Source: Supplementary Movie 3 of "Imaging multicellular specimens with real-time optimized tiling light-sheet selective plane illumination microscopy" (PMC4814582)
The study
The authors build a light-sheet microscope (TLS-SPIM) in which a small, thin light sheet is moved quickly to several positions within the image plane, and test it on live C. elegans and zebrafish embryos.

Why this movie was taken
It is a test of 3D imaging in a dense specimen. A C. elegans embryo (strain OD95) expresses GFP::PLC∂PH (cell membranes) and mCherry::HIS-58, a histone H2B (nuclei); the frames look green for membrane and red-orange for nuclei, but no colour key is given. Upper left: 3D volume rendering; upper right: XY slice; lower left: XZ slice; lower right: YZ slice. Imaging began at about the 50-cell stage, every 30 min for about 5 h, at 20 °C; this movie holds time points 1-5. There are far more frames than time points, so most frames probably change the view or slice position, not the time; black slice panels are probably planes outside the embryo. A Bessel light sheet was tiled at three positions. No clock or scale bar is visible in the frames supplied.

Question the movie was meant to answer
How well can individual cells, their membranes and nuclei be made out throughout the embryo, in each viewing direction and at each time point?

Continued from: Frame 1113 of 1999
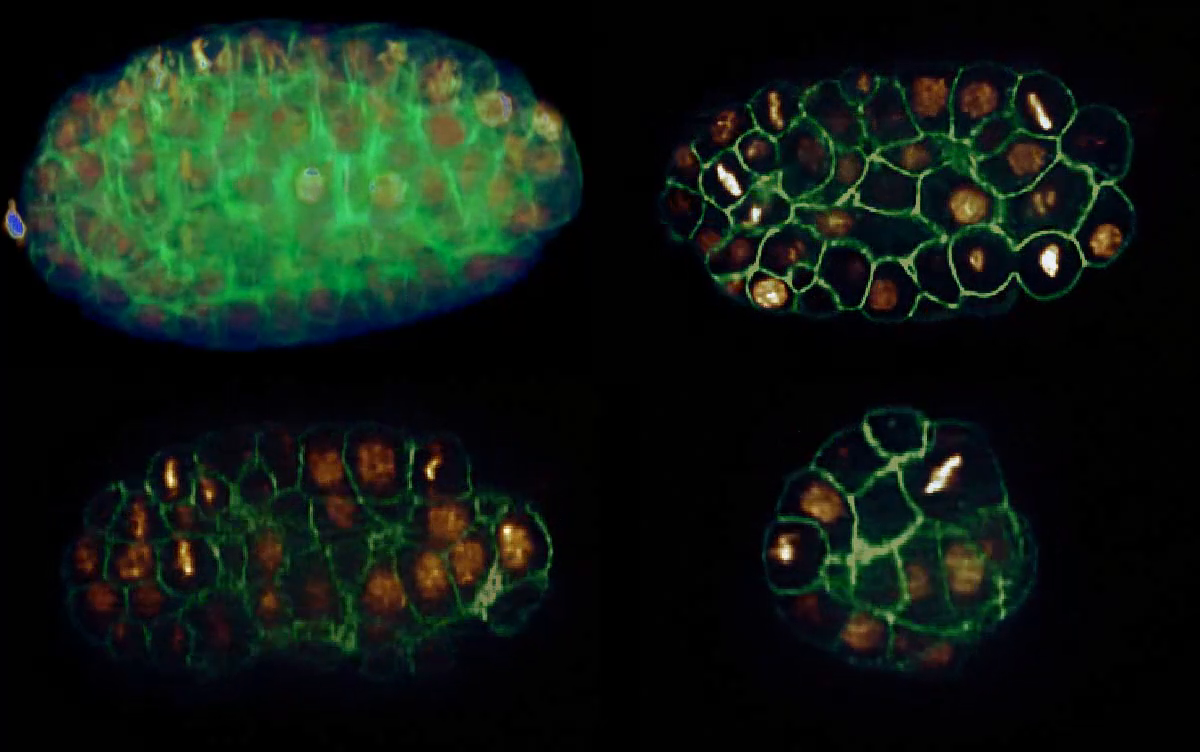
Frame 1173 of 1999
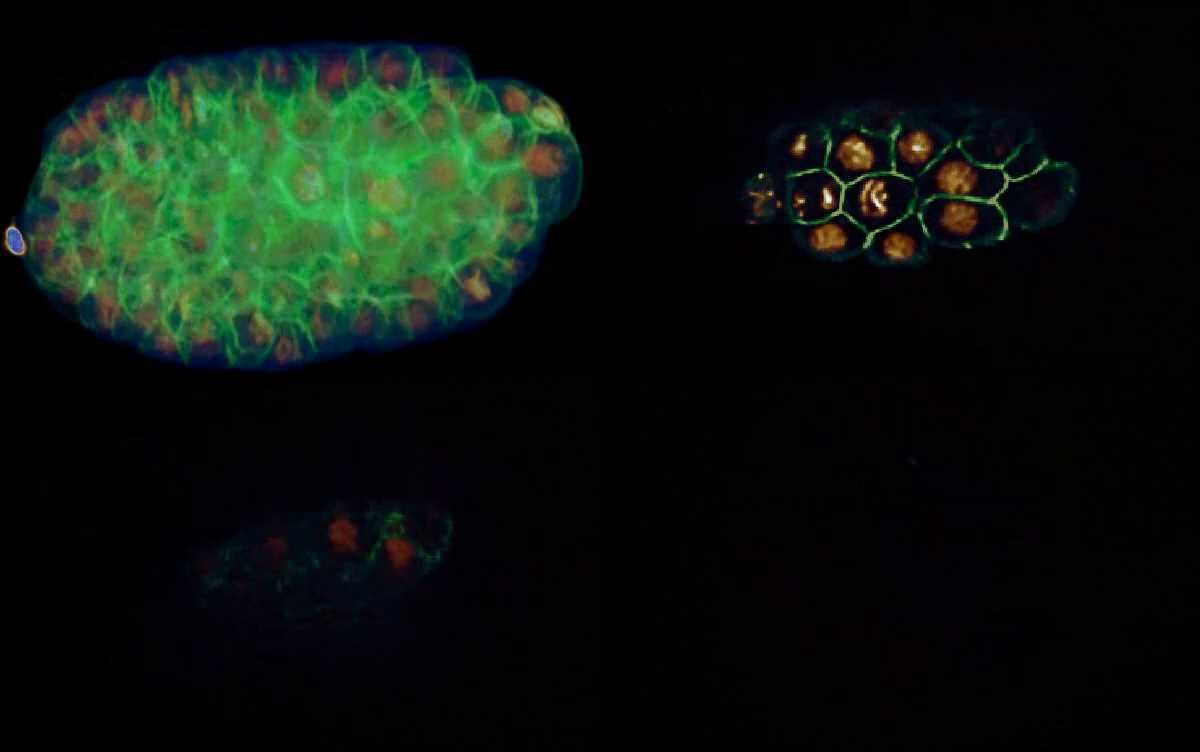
The outer cells are still in the same mitotic round, probably still in the third time point; the sections are running out through the embryo's surface, so no cell has been seen to advance. This surface layer is tightly packed, with polygonal contacts. Toward the presumed anterior, a small group of neighbours holds condensed chromatin, while the cells around them keep round, mottled nuclei, again fitting related cells in near-synchrony.

Successive depths separate the stages within this group. In one cell, chromatin appears as two short bars, then several clumps, then curved strands within a nucleus-sized disc. This fits condensing chromosomes lying near the nuclear envelope, so late prophase or prometaphase. Its immediate neighbour keeps two separate, facing bars through several depths inside one outline, which fits anaphase. Cells beside them hold single edge-on plates. Paired bars in a single section are therefore ambiguous, but they can be told apart when followed through depth.

The two bright interior nuclei stay round as the view tilts, which remains compatible with Z2 and Z3 but does not identify them.

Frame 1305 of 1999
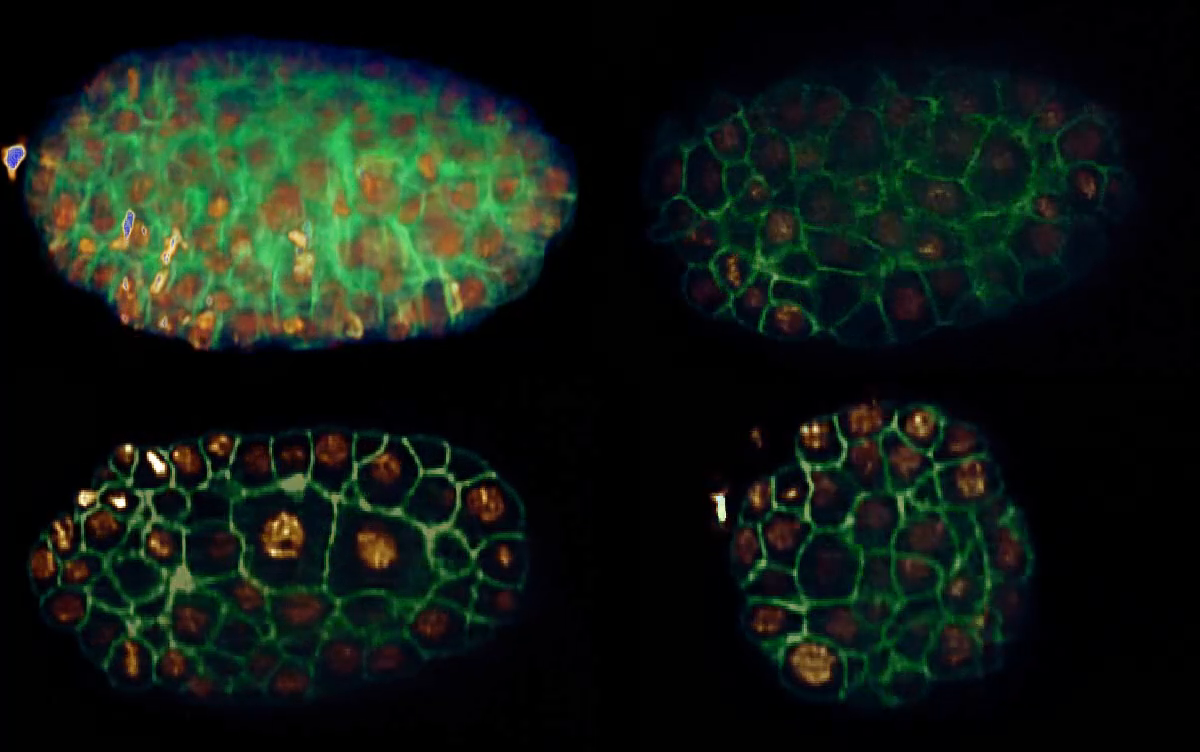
The embryo is now probably at its fourth time point, about 90 minutes in, and is still dividing, mainly among small cells at the presumed anterior. Along one flank there, several neighbours hold very dense bars or compact masses, one plate-like across successive depths, as expected of related cells in mitosis. Most other nuclei are mottled and uncondensed. The intervening divisions fell between time points.

The core contains two large cells lined up along the long axis, with broad, clumped chromatin and much cytoplasm around it. They lie where the two large, mottled cells lay half an hour earlier and lack the extreme brightness of the Z2/Z3 candidates, so they are more likely gut precursors. In other work those cells cycle slowly inside the embryo, and the coarser chromatin here could mean that they are approaching division. Continuity was not traced.

A second very bright histone body, with small fragments, now lies outside the anterior flank, separate from the one at the tip. It was not evident before, and could be a displaced polar body, an extruded dying cell or debris.

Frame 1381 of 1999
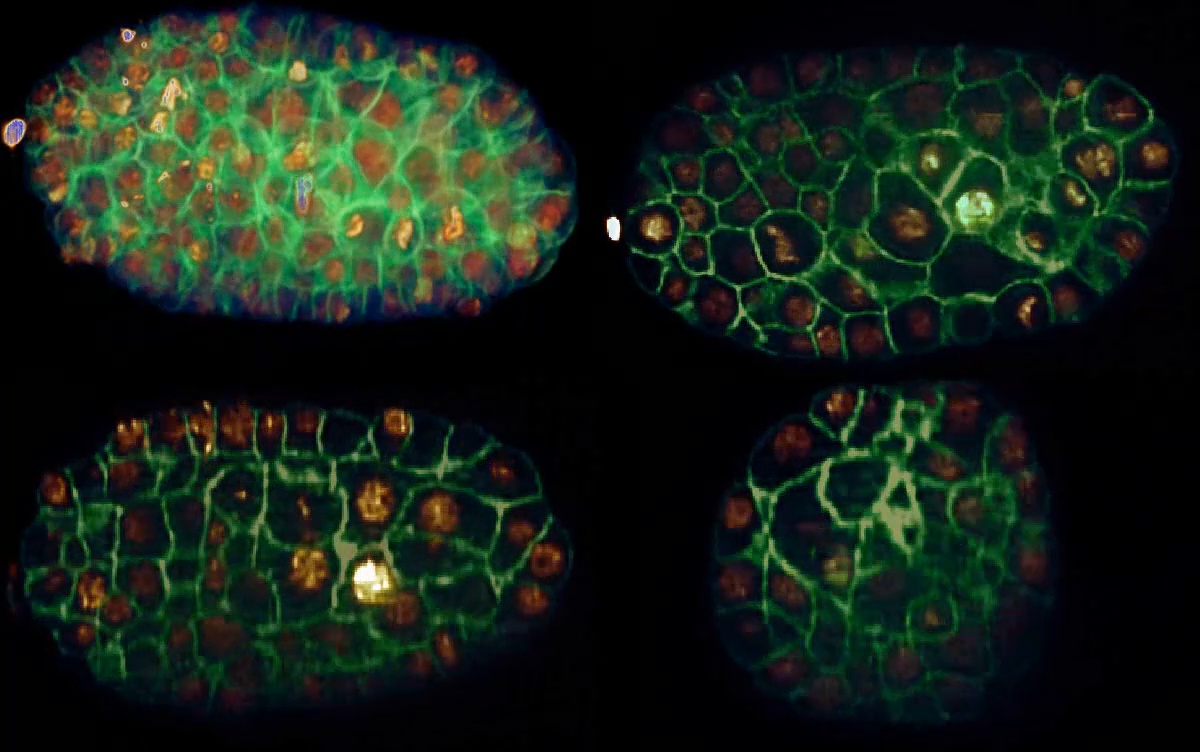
The embryo is still within what is probably its fourth time point, and the deeper sections show that division is not confined to small anterior cells, as I suggested. Just beneath the outer layer, two adjacent rounded cells each contained compact, dense chromatin over several successive planes, fitting metaphase in closely related cells. Elsewhere, a large interior cell holds curved chromatin strands, and several posterior cells hold thick clumps, probably earlier mitotic stages.

One interior cell toward the posterior differs. Its histone signal is exceptionally strong, in a round, full-sized, mottled nucleus, with unusually strong PLC∂PH signal around it. It lies close to where the bright pair lay half an hour earlier, and it is distinct from the two clumped nuclei further forward, which leaves gut precursors more plausible for those. A Z2/Z3 germline cell fits best; a dying cell would be expected to shrink and compact its chromatin.

Along one surface, the outer cells form a row with straight lateral membranes, an epithelium-like arrangement whose fate is unknown.

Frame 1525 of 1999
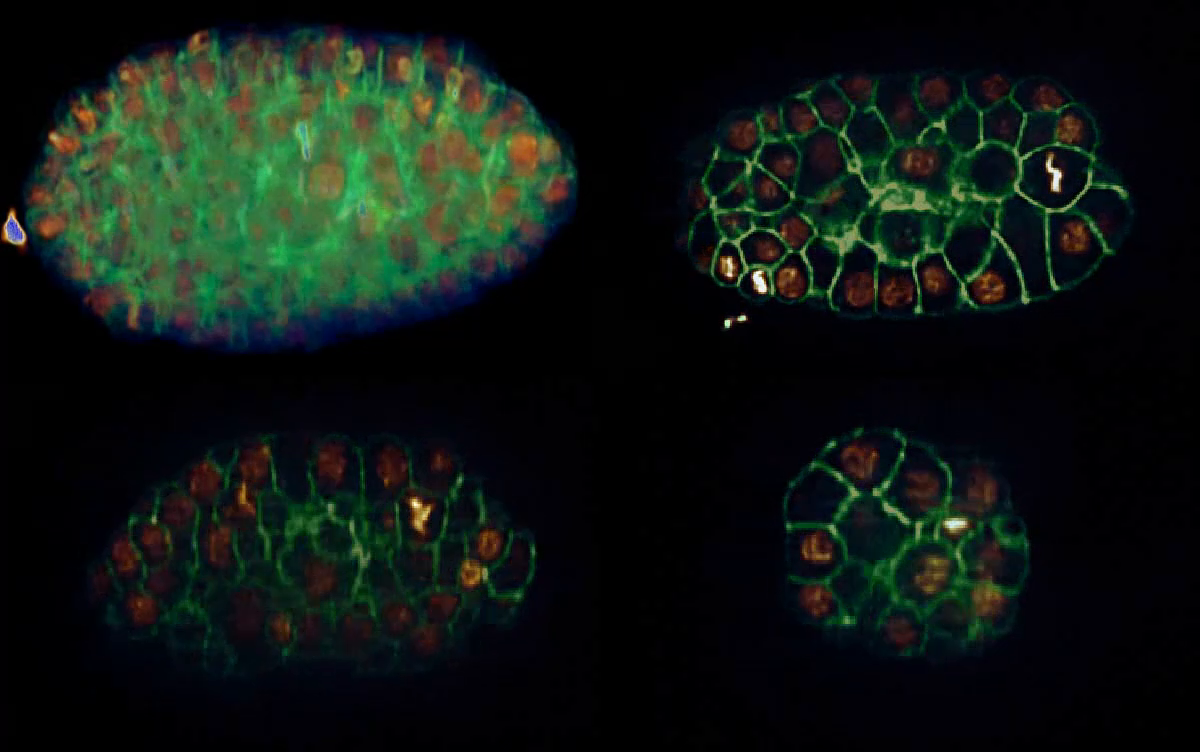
The large cells at the core are dividing too, so mitosis spans the embryo's depth in what is still probably its fourth time point. One rounded interior cell near mid-length holds a dense chromatin bar in both lengthwise sections but a broad mass in cross-section, and it stays narrow in the whole-embryo view as it turns. That is a metaphase plate lying across the long axis. Since the spindle is perpendicular to its plate, this cell would place its daughters along the anterior-posterior axis. Two touching neighbours also hold plate-like bars or dense clumps over successive planes, so three large core cells are in mitosis together, possibly gut or other internalised precursors. Further toward the posterior, a smaller cell shows two facing bars inside one outline, fitting anaphase.

Between these dividing cells and the posterior, a second exceptionally bright nucleus appeared beside the one just described, each in its own strong PLC∂PH outline with a thick shared border. The pair is thus still two undivided cells about 90 minutes in, while the cells around them divide, which strengthens the Z2/Z3 reading.

Most outer cells nearby keep mottled interphase nuclei. The histone fragments by the anterior flank lie outside every cell outline, with no visible membrane of their own, so a polar-body remnant or debris is likelier than a living cell.

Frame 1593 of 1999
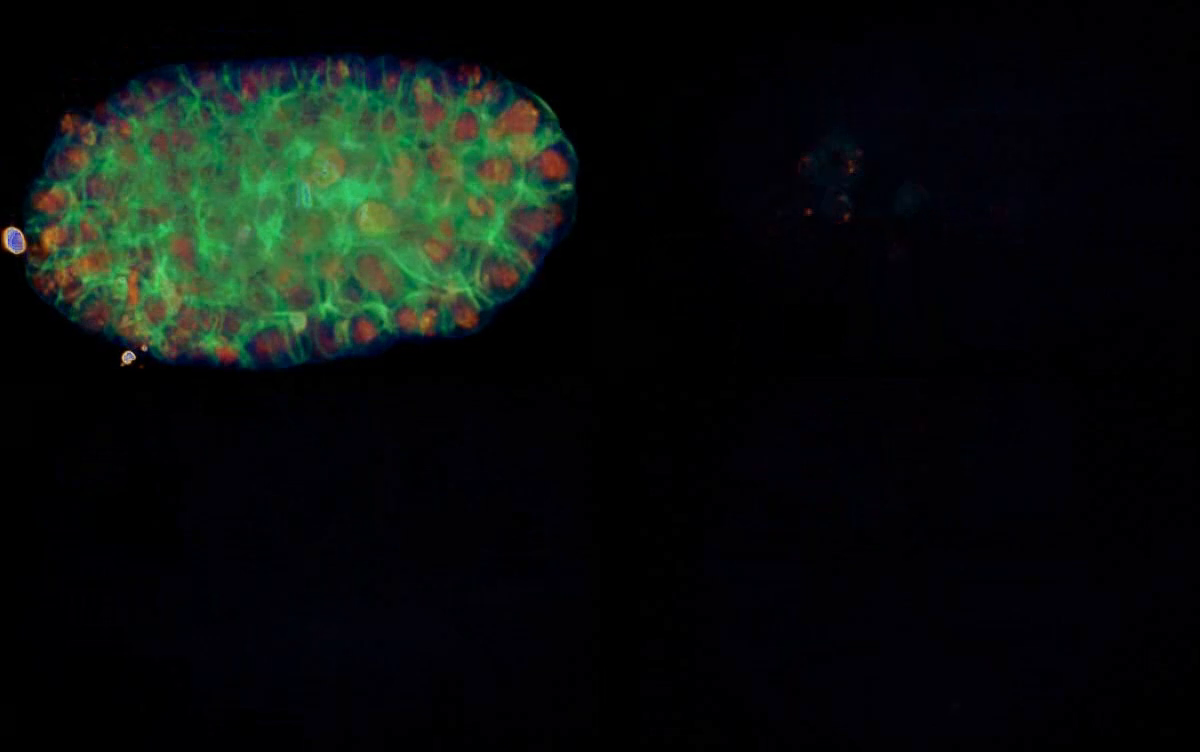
The embryo is still in what is probably its fourth time point. Near the posterior, two large neighbouring cells are dividing at slightly different steps. The cell nearer the tip holds one irregular chromatin bar. A complete PLC∂PH-marked membrane separates it from its neighbour, whose single bar comes into view first. Deeper sections through that elongated neighbour then show two well-separated chromatin masses within one closed outline, so it is in anaphase or telophase before the furrow has closed. Such close timing suggests related cells, possibly sisters, though no lineage was traced.

Toward the surface, small anterior cells range from mottled nuclei to coarse clumps and short bars, so neighbours there are at different cycle stages. One small, rounded outer cell is almost filled with bright histone signal. Prophase, a metaphase plate seen face-on and a dying cell all remain possible.

The last section only grazes the surface, so no cells have been lost. In the whole embryo, two large nuclei in the core remain round and distinct within strong membrane signal. Their place matches the bright pair seen in the sections, so they are probably the Z2/Z3 candidates.

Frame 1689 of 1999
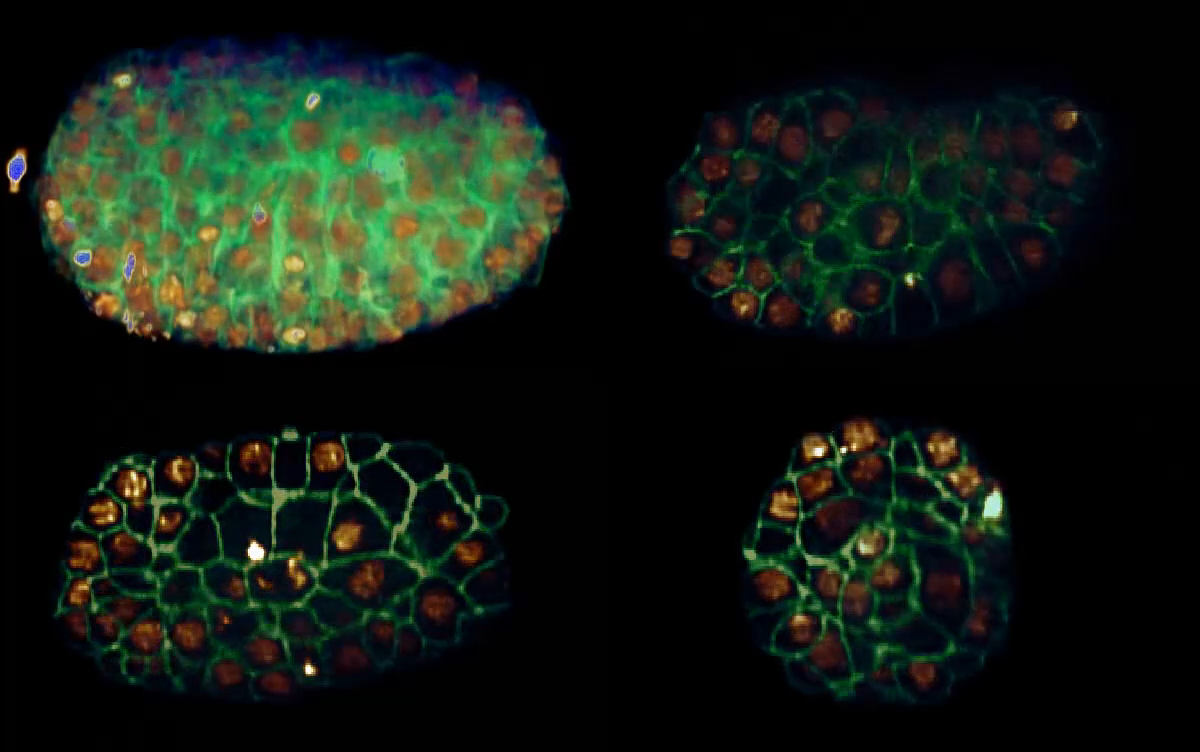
The embryo has probably entered its fifth time point, about two hours in, and is taking on tissue organisation. Most histone-marked nuclei are now small, round and mottled, so most cells are between divisions. The core plates and large posterior bars are not evident as such, although any exit from mitosis fell between time points. Some small cells at the presumed anterior hold bright, coarse chromatin, probably condensing, and one interior cell contains curved clumps compatible with prophase or prometaphase.

Along one surface, tall outer cells stand in a row over larger interior cells, which meet along a nearly continuous membrane line. This strengthens the epithelium-like reading. In other work, epidermal precursors cover internalised gut cells around this age, but these identities are guesses.

Several tiny, intensely bright histone bodies lie near interior cell borders. They lack the breadth expected of a plate seen face-on, so pyknotic dying cells are the likeliest reading, with plates cut edge-on also possible. An engulfed polar body is unlikely this late, since in other work its histone signal is gone about an hour and a half after engulfment at the four-cell stage (PMC11581207).

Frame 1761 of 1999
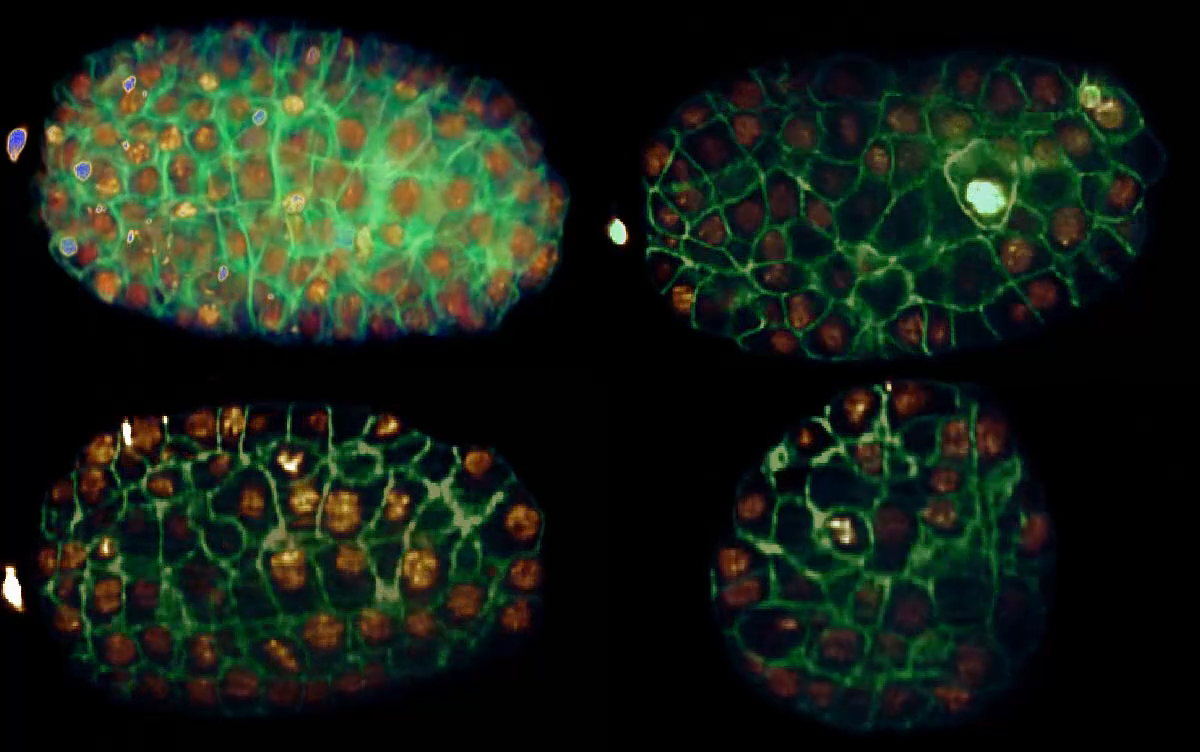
The interior cells now show an ordered core that looks like a forming gut. Beneath the outer row, successive sections reveal large cells in two facing rows, about three abreast, whose round, mottled nuclei in places lie close to the border between the rows. In other work, the gut primordium becomes two layers of paired cells around this age (PMC4817974), and its nuclei later shift toward the midline where the lumen opens. This strengthens the earlier gut reading, though no lineage was traced. Their open chromatin fits interphase.

Toward the posterior, a rounded interior cell holds one exceptionally bright, full-sized nucleus, set to one side of a large cell with a complete, strongly PLC∂PH-marked outline. It lies where the Z2/Z3 candidates lay at the earlier time points, so it is probably one of them; a dying cell would be expected to shrink. No sister is clear in this plane. Elsewhere, small rounded cells with dense clumps could be mitotic or dying.

This is still probably the fifth time point: the sections deepened and the view turned, so no movement or division was observed.

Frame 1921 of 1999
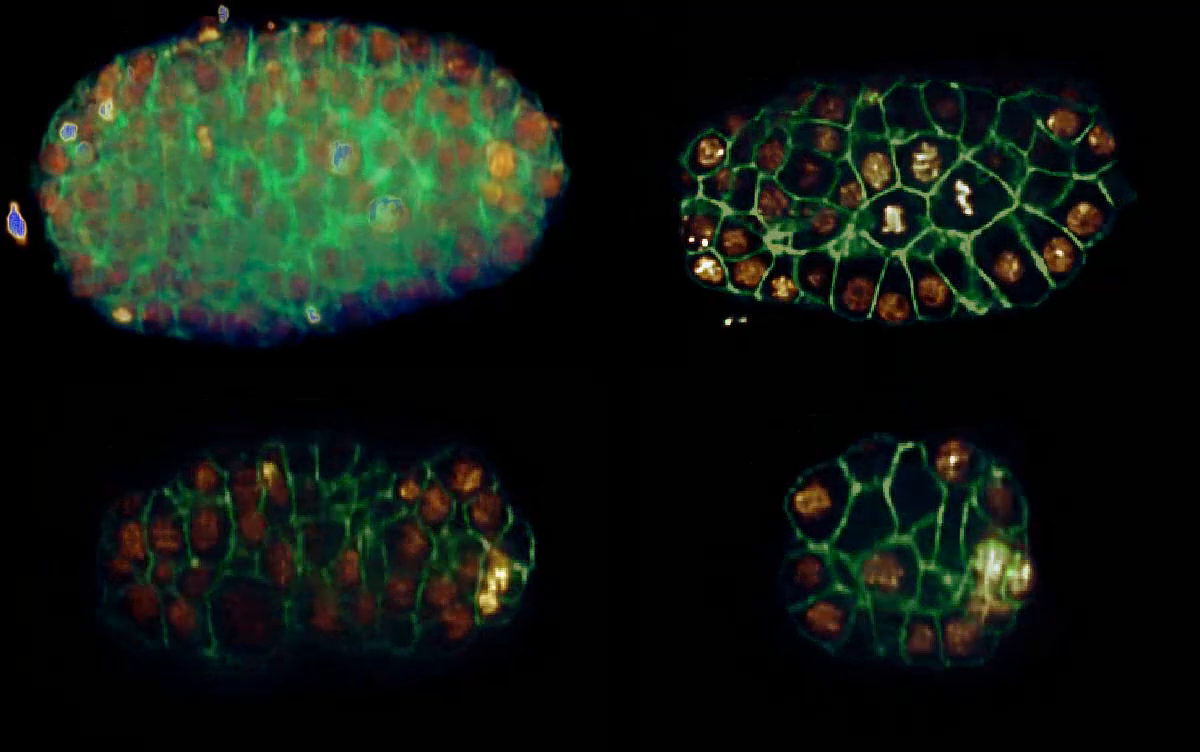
Lineage-timed division continues at the fifth time point. Just inside the outer row, four large neighbouring cells now appear in section. Two hold dense, irregular chromatin bars, probably metaphase or prometaphase, and two have coarse chromatin clumps, probably late prophase. Such close staging suggests related cells, perhaps mesodermal or gut precursors, though neither lineage was traced.

Intermediate sections also cut one bright histone figure as a ring across the embryo, while a lengthwise section showed a narrow bar. If these are the same cell, chromosomes encircle the spindle in a plate perpendicular to the long axis, and the daughters would separate along it.

The second cell of the posterior bright pair came into section, in its own strong PLC∂PH outline, with thick membrane signal between it and its neighbour. Both nuclei are at least twice as bright as typical nuclei, are no smaller, and are still two after about two hours in which the rest of the embryo roughly doubled its cells. A pair that neither divides nor shrinks is what the germline sisters Z2 and Z3 should look like, and it argues against mitotic or dying cells; the lineage itself was not traced. Large core cells with open, round nuclei persisted through several planes, keeping the gut reading possible. The small outlines are near-surface sections, and no cell was seen to divide.

